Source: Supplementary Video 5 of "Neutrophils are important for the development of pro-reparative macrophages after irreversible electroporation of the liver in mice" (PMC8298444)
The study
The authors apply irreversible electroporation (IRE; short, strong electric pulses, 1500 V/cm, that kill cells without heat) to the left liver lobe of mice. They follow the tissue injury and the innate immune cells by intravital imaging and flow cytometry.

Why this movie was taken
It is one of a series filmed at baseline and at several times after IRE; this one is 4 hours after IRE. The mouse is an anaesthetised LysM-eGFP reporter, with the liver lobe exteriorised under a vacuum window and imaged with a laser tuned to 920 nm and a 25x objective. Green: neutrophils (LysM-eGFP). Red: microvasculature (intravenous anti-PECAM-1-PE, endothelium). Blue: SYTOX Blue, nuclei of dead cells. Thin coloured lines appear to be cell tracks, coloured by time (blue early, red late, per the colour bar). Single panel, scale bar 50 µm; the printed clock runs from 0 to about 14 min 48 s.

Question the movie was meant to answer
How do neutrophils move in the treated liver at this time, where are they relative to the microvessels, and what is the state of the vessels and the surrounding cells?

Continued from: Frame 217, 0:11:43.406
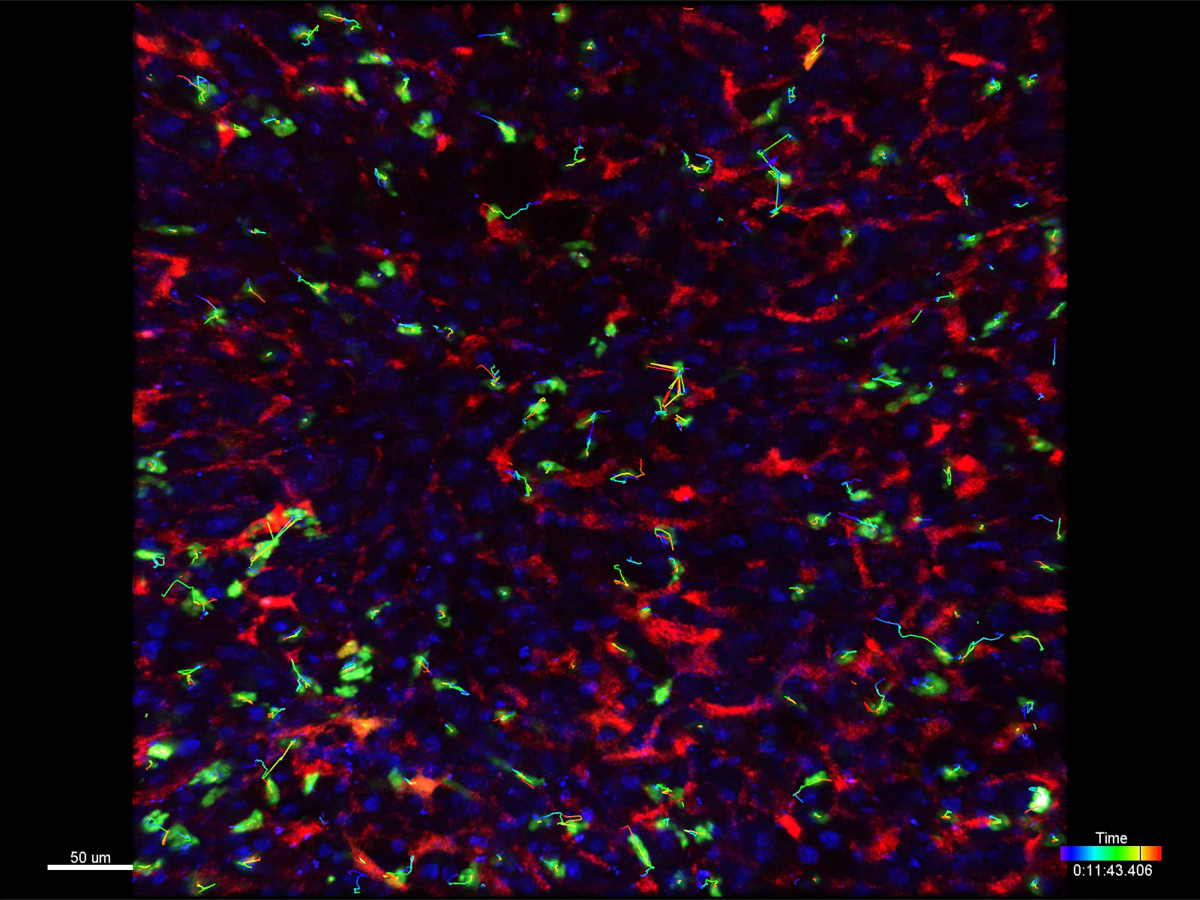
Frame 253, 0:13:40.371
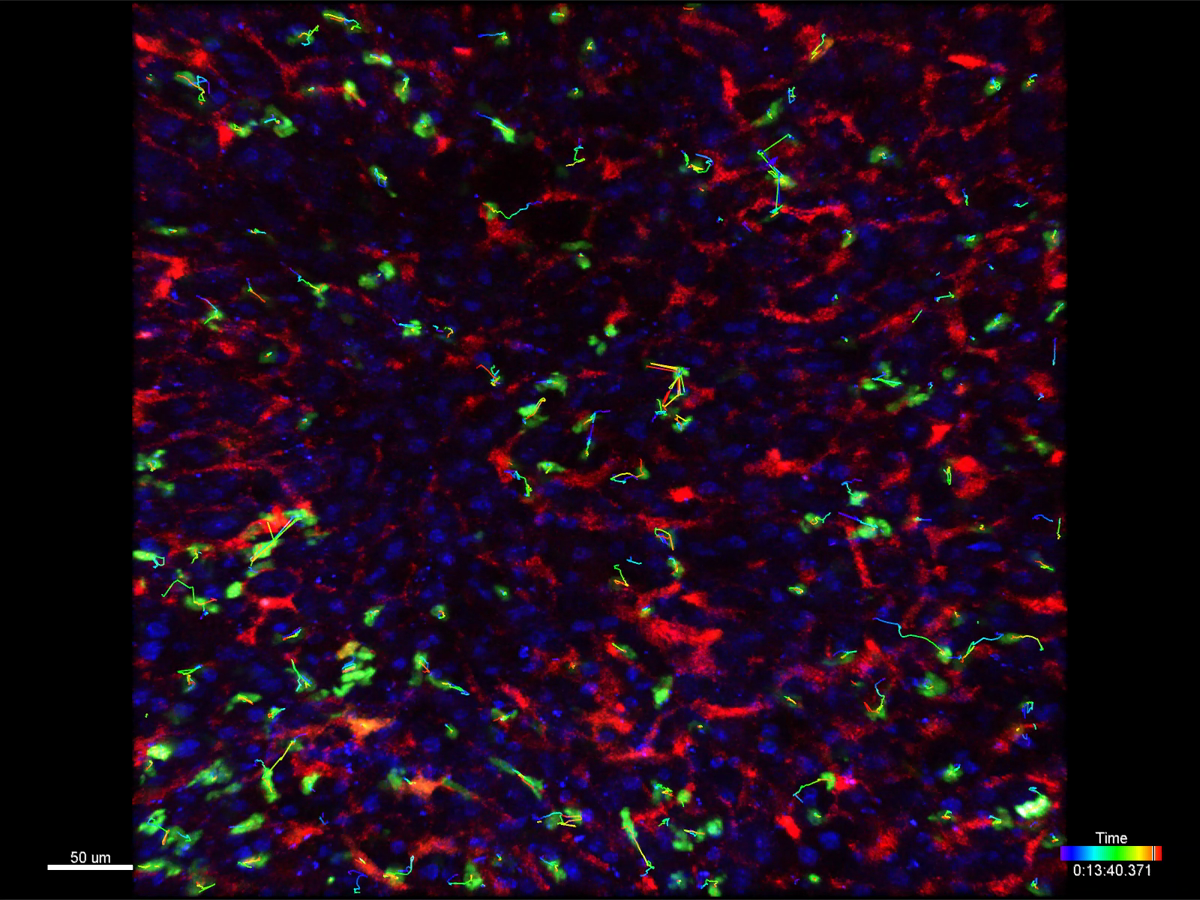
One neutrophil makes the fastest run followed so far while most of the others stay local. The elongated LysM-eGFP cell near the lower part of the field moves its bulk by about 17 µm in two minutes, near 9 µm per minute, with a broad front and a thin tail, the polarised shape expected of actin-driven crawling with a retracting rear. It comes to lie beside the end of another PECAM-1 fragment. A second cell curves round a SYTOX Blue-positive nucleus and gathers into a compact body against a vessel fragment, pulling in its rear. Both move between stretches of labelled endothelium, but the movie does not show whether unlabelled sinusoid or dead parenchyma lies between. Most clusters rearrange without dispersing.

The very bright cell at the edge of the field stretches obliquely and shifts by about 6 µm, so it behaves as a living, motile cell; its identity is unresolved.

The PECAM-1 fragments neither reconnect nor visibly collapse further, and SYTOX Blue shows no new wave of death. Living myeloid cells thus search tissue that was largely killed before filming began. Their patchy association with PECAM-1 leaves open whether they are trapped in sinusoids or have entered the parenchyma.

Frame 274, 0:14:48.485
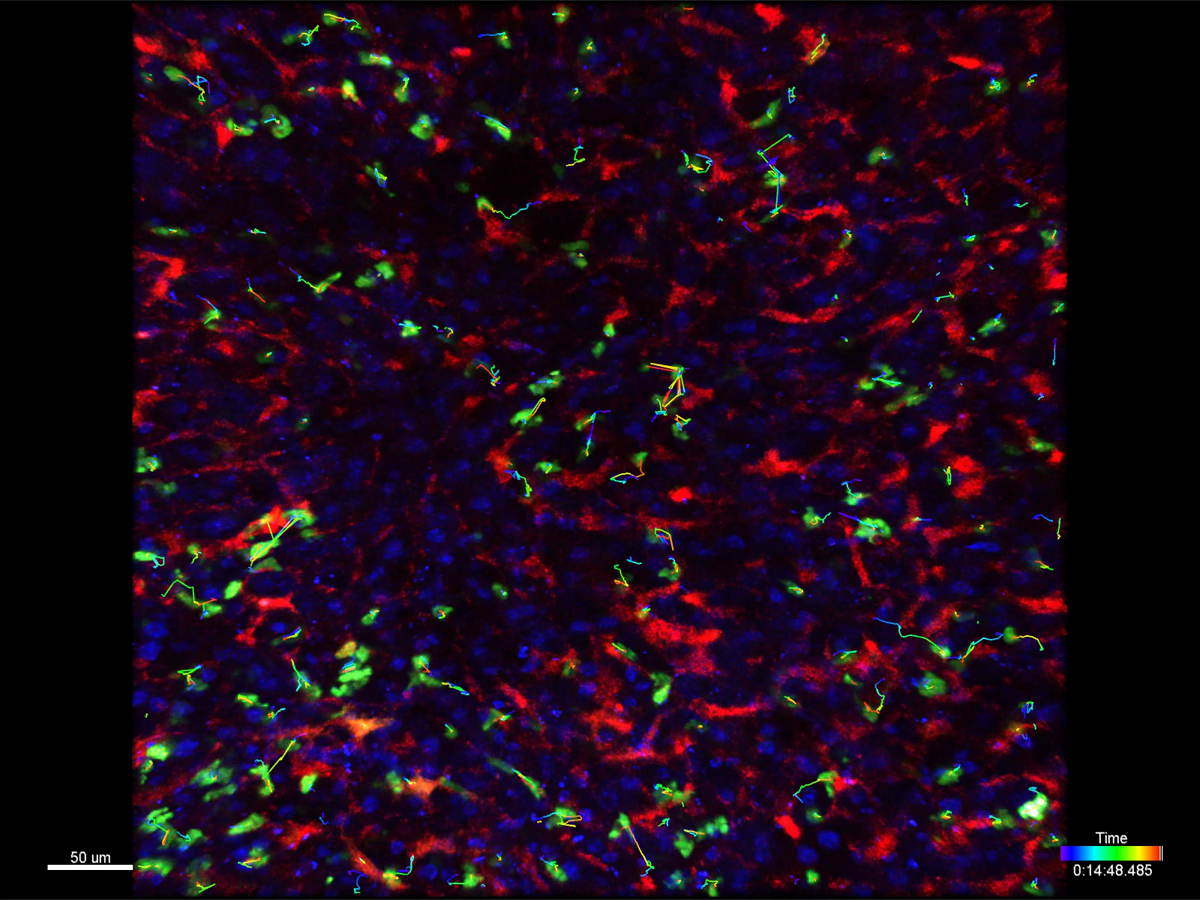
The neutrophils stay in the same stop-start state through this last minute. In the sparsely labelled region, the cell that stopped earlier stretches out and its bulk slips back about 3 µm from the end of its track, while a neighbour beside a PECAM-1 fragment sends out a long process in a new direction. The gap-crossing cell lengthens over the far vessel fragment. These opposing, cell-by-cell changes suggest local actin activity more than tissue drift. The fast cell near the lower part of the field ends its run at the vessel fragment: its body shortens and splits into two lobes with only a few micrometres of further advance. A neutrophil choosing between directions, or meeting an obstacle, would look like this.

The packed cluster keeps its place, as do the two bodies with overlapping LysM-eGFP and PECAM-1 signal; their immobility would suit resident macrophages, but does not identify them. The vessel fragments and SYTOX Blue-positive nuclei show no new change. Neutrophils thus remain active but mostly locally retained among cells that were already dead, and whether they are inside or outside the sinusoids stays unresolved.

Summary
Four hours after IRE, living LysM-eGFP cells, presumably mostly neutrophils, occupy liver with widespread SYTOX Blue-positive nuclei; the field holds about five times as many LysM-eGFP objects as the baseline movie. Lethal permeabilisation probably releases danger signals that recruit and retain them. From 0:00 to 14:48 most cells search locally: they stretch, round up and pause. Among 89 cells that could be followed throughout, median net displacement is about 5 µm and median speed under 2 µm per minute; 11 move more than 15 µm. A few run farther. One crosses an unlabelled gap between two PECAM-1 fragments, about 35 µm net; another covers about 25 µm between 5:52 and 9:46, then halts; a third covers about 30 µm between 9:46 and 13:40. A cell in a sparsely labelled region advances until 5:52, stops, and slips back at the end.

SYTOX Blue nuclei brighten by roughly a third during the first 4–6 minutes across the whole field, then level off. Most are present from the start, so dye loading into already dead cells is the likeliest reading. From about 7 minutes one vessel-dense region fades in all three channels, which fits focus drift. In the most SYTOX-rich region, LysM-eGFP coverage nearly doubles, and keeps rising after SYTOX Blue and PECAM-1 have levelled off or fallen. That suggests some neutrophils really arrive there, although depth movement is not excluded.

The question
The movie answers partly. Motion is the clearest part: slow, stop-start crawling with no strong shared direction and occasional runs at 3–9 µm per minute. Some cells lie on or beside PECAM-1 fragments and others in weakly labelled gaps, and some runs start or end at a fragment, but without a defined lumen or depth view these frames cannot show whether cells are intravascular. Microvessel labelling is discontinuous, but it is similarly discontinuous at baseline, so it does not show IRE damage; a companion movie is described as showing patent, perfused vessels 30 minutes after IRE, and perfusion at 4 hours was not measured here. Many surrounding cells are dead, probably including hepatocytes, although SYTOX Blue does not identify cell type.

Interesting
1. Neutrophil groups grow in the SYTOX-rich region: LysM-eGFP beside a dense vessel fragment covers over half again as much area by 9:46, and a packed column nearby gains about 40% by 5:52, touched by a neighbouring cell by 9:46. These could be small swarms, or cells entering focus. Confidence is moderate. Volumetric imaging with leukotriene B4 receptor blockade would test this.

2. Two nearly stationary, stellate PECAM-1-positive bodies overlap with LysM-eGFP. One overlaps from the start; the other gains LysM-eGFP signal until about 5:52 while its PECAM-1 brightens too, which favours movement into focus. They may be resident macrophages holding antibody or neutrophils on endothelium. F4/80 and Ly6G labelling, an isotype-PE control and depth stacks would separate these.

3. Motility differs between neighbours: a few cells make runs of 25–40 µm while most remain local. Sinusoids may guide the runners, or clots and debris may hold the others. Confidence in the difference is good; the cause is a guess. Three-dimensional tracking with a perfused dextran, fibrin and platelet labels, and integrin blockade would test it.

